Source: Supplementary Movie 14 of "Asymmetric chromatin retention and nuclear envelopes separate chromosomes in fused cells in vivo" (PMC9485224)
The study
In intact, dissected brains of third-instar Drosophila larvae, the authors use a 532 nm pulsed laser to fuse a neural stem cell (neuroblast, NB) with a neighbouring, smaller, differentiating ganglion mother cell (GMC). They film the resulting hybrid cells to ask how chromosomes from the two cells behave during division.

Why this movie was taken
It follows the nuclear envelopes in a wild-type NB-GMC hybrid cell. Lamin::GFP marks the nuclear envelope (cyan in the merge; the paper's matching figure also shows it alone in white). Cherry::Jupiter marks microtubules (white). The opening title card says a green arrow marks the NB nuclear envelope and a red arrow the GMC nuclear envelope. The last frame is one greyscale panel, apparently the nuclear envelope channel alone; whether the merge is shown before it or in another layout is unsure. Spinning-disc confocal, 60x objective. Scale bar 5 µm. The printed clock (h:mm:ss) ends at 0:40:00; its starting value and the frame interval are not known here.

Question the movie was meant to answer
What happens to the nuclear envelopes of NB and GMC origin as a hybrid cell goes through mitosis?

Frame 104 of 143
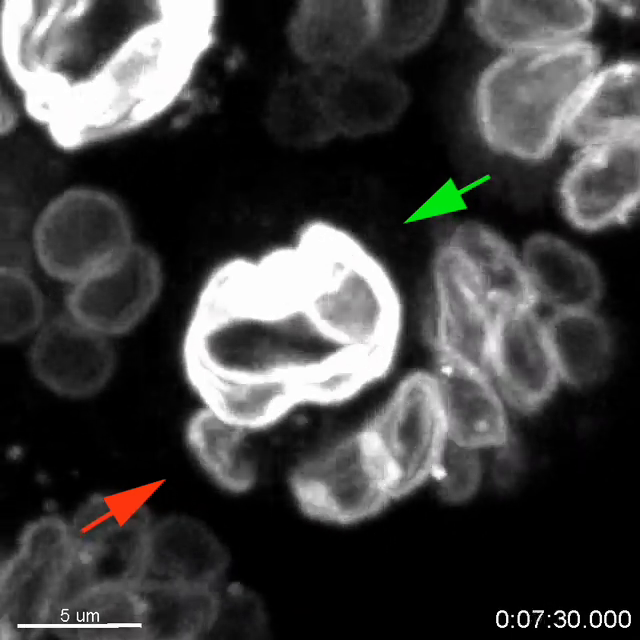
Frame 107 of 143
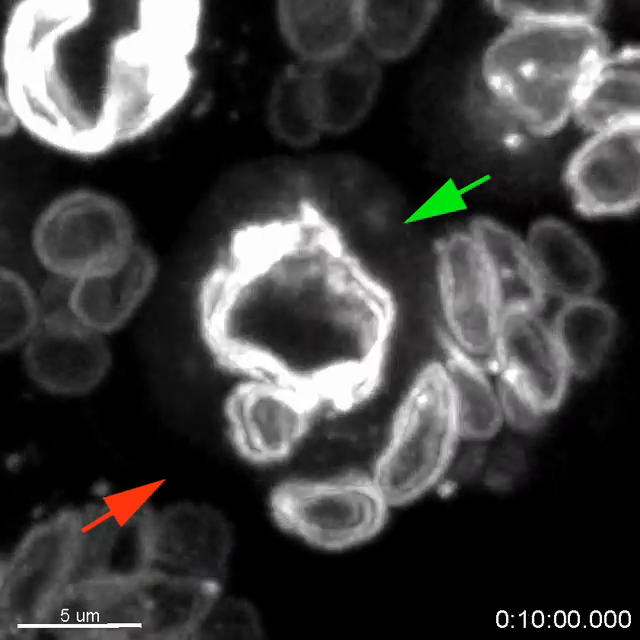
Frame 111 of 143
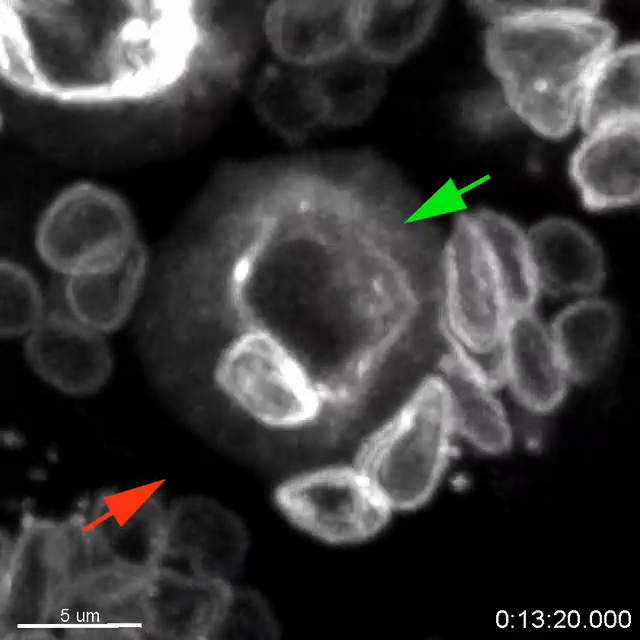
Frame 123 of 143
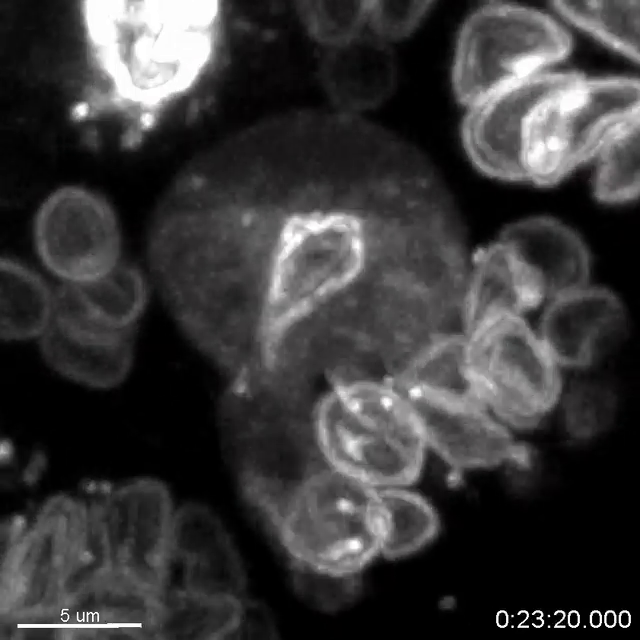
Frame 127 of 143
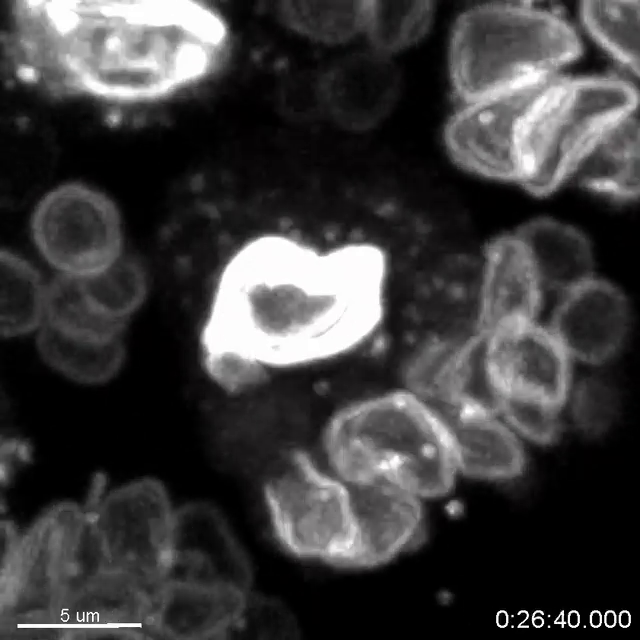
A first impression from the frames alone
A lamin-containing band separates two lamin-poor compartments during mitosis. Seen: at 15:50 fragments divide a small GMC-side area from the main dark spindle area, and by 19:10 two darker territories remain with a brighter band between them. Established: unfused fly neuroblasts keep envelope membrane around the spindle in mitosis (cited in earlier notes). Inference: persistent envelope remnants could keep the parental chromosome sets apart in a shared spindle. Lamin is not a membrane marker and chromatin is unlabelled, so this is suggestive only.

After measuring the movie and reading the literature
Nuclear-envelope remnants briefly divide a fused cell's spindle
In the one filmed cell made by fusing a fly neural stem cell with its smaller daughter, lamin from the two nuclear envelopes forms a line between two compartments during division and then fades, as the source paper already shows and draws.

The claim that matters, that envelope remnants keep the two parental chromosome sets apart, cannot be tested here: neither membrane nor chromatin is labelled, nothing is perturbed, and there is one cell. What can be tested is whether a lamin line separates two lamin-poor areas.

In that 1 cell it does. Fly neuroblasts keep a lamina-supported shell around the spindle (PMC8491657), so a neuroblast fused with a ganglion mother cell should carry two. The small GMC shell moves against the NB spindle envelope, crumples and leaves a beaded line where the shells touched. At 15:50 the line stands about 100 grey levels above both sides; the open lumen gives about 1. Median contrast then falls to 65, 37, 25 and 15. Against an equal-width null from later cytoplasm, 13 of 13 strips pass at 16:40, 11 at 17:30, 10 at 18:20 and only 6 at 19:10, all in the upper part. The fading is mostly not bleaching, since non-dividing nuclei dim far less. So the first reader's first frame is secure and the last is true for part of the band.

Some measurements go against the simple reading. The outer wall of the left area is barely measurable at 15:50, though clearer later. The band does not mark a microtubule-free gap; 54-69% of strips lie within 10 px of the brightest bundle. Lamin and microtubule signals correlate positively in the band region, although the slope changes enough between regions to make bleed-through unlikely. For the weakest frames, lamin retained among fibres is a fair rival. One tailed nucleus re-forms by 23:20, so any partition is transient.

Other movies cannot repeat the test, as none carries an envelope marker. Movies 3 and 4 show GMC chromatin beside the NB plate, which fits two compartments without showing a wall.

The finding is already published in the source. The title makes the claim; the text says the envelopes stay separate until early anaphase and then become diffuse. Fig. 6b shows this cell, and its schematics at 09:10 and 11:40, matching 16:40 and 19:10 by eye, draw two adjoining compartments. A reviewer called the barrier claim a correlation, and the authors conceded that later separation is unclear. The causal version is known from the C. elegans zygote (PMC7544505). What remains is a decay curve for one cell and the overlap with a microtubule bundle.

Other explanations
1. Lamin or cytoplasm held among spindle fibres, no envelope: about 10% for 15:50-17:30, about 40% at 19:10. For: the band tracks the brightest MT bundle. Against: the bright beads continue directly from the GMC shell, and MT-rich lumen in 111-113 shows little lamin.
2. Cherry-to-GFP bleed-through: below 5%. Lamin-on-MT slopes range from -0.26 to 0.43 in 111-119, and the bright late midzone gives -0.08 to 0.16 in 123-125. Against this rejection: positive correlations of 0.42-0.51 in the band region at 115-118, and slopes of 0.55-0.65 in the midzone windows of 120-121, which also include cell edge and neighbouring nuclei.
3. Fold of the NB envelope alone: about 5%. Against: the GMC shell is followed to the site.
4. Overlap of walls at different depths in a flattened view: cannot be excluded.
5. Compression or display scaling: unlikely at 15:50 (contrast 101; strip noise 2-3 levels in 117-118), possible for the lower band at 19:10.

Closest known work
Nearest: PMC9485224 (source, opened): same cell, compartments and interpretation; left over is only a decay measurement of the band and its overlap with an MT bundle.
PMC8491657 (opened): unfused fly neuroblasts keep a lamina-supported, leaky envelope through mitosis; one nucleus, no fusion.
PMC7544505 (opened): in C. elegans zygotes, lamin that cannot be removed keeps parental chromosome sets apart and gives paired nuclei; a causal test in another organism.
PMC8956289 and PMC8563290 (not opened; abstract openings): pronuclear envelope scission in that zygote, and dual spindles in bovine zygotes.

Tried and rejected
Bleed-through: judged unlikely from varying slopes, though 120-121 windows were positive. Bleaching as the cause of fading: reference nuclei fell only 83 to 78. Septum in every neuroblast: absent by eye in the one control of Fig. 6a; the neighbouring dividing neuroblast is cropped and too bright to measure. MT-free gap between two spindles: rejected. Full-length band at 19:10: dropped, since 7 of 13 strips are within the equal-width null. Ridge after 20:00: dropped. Repeat in Movies 3, 4, 5: no envelope label.

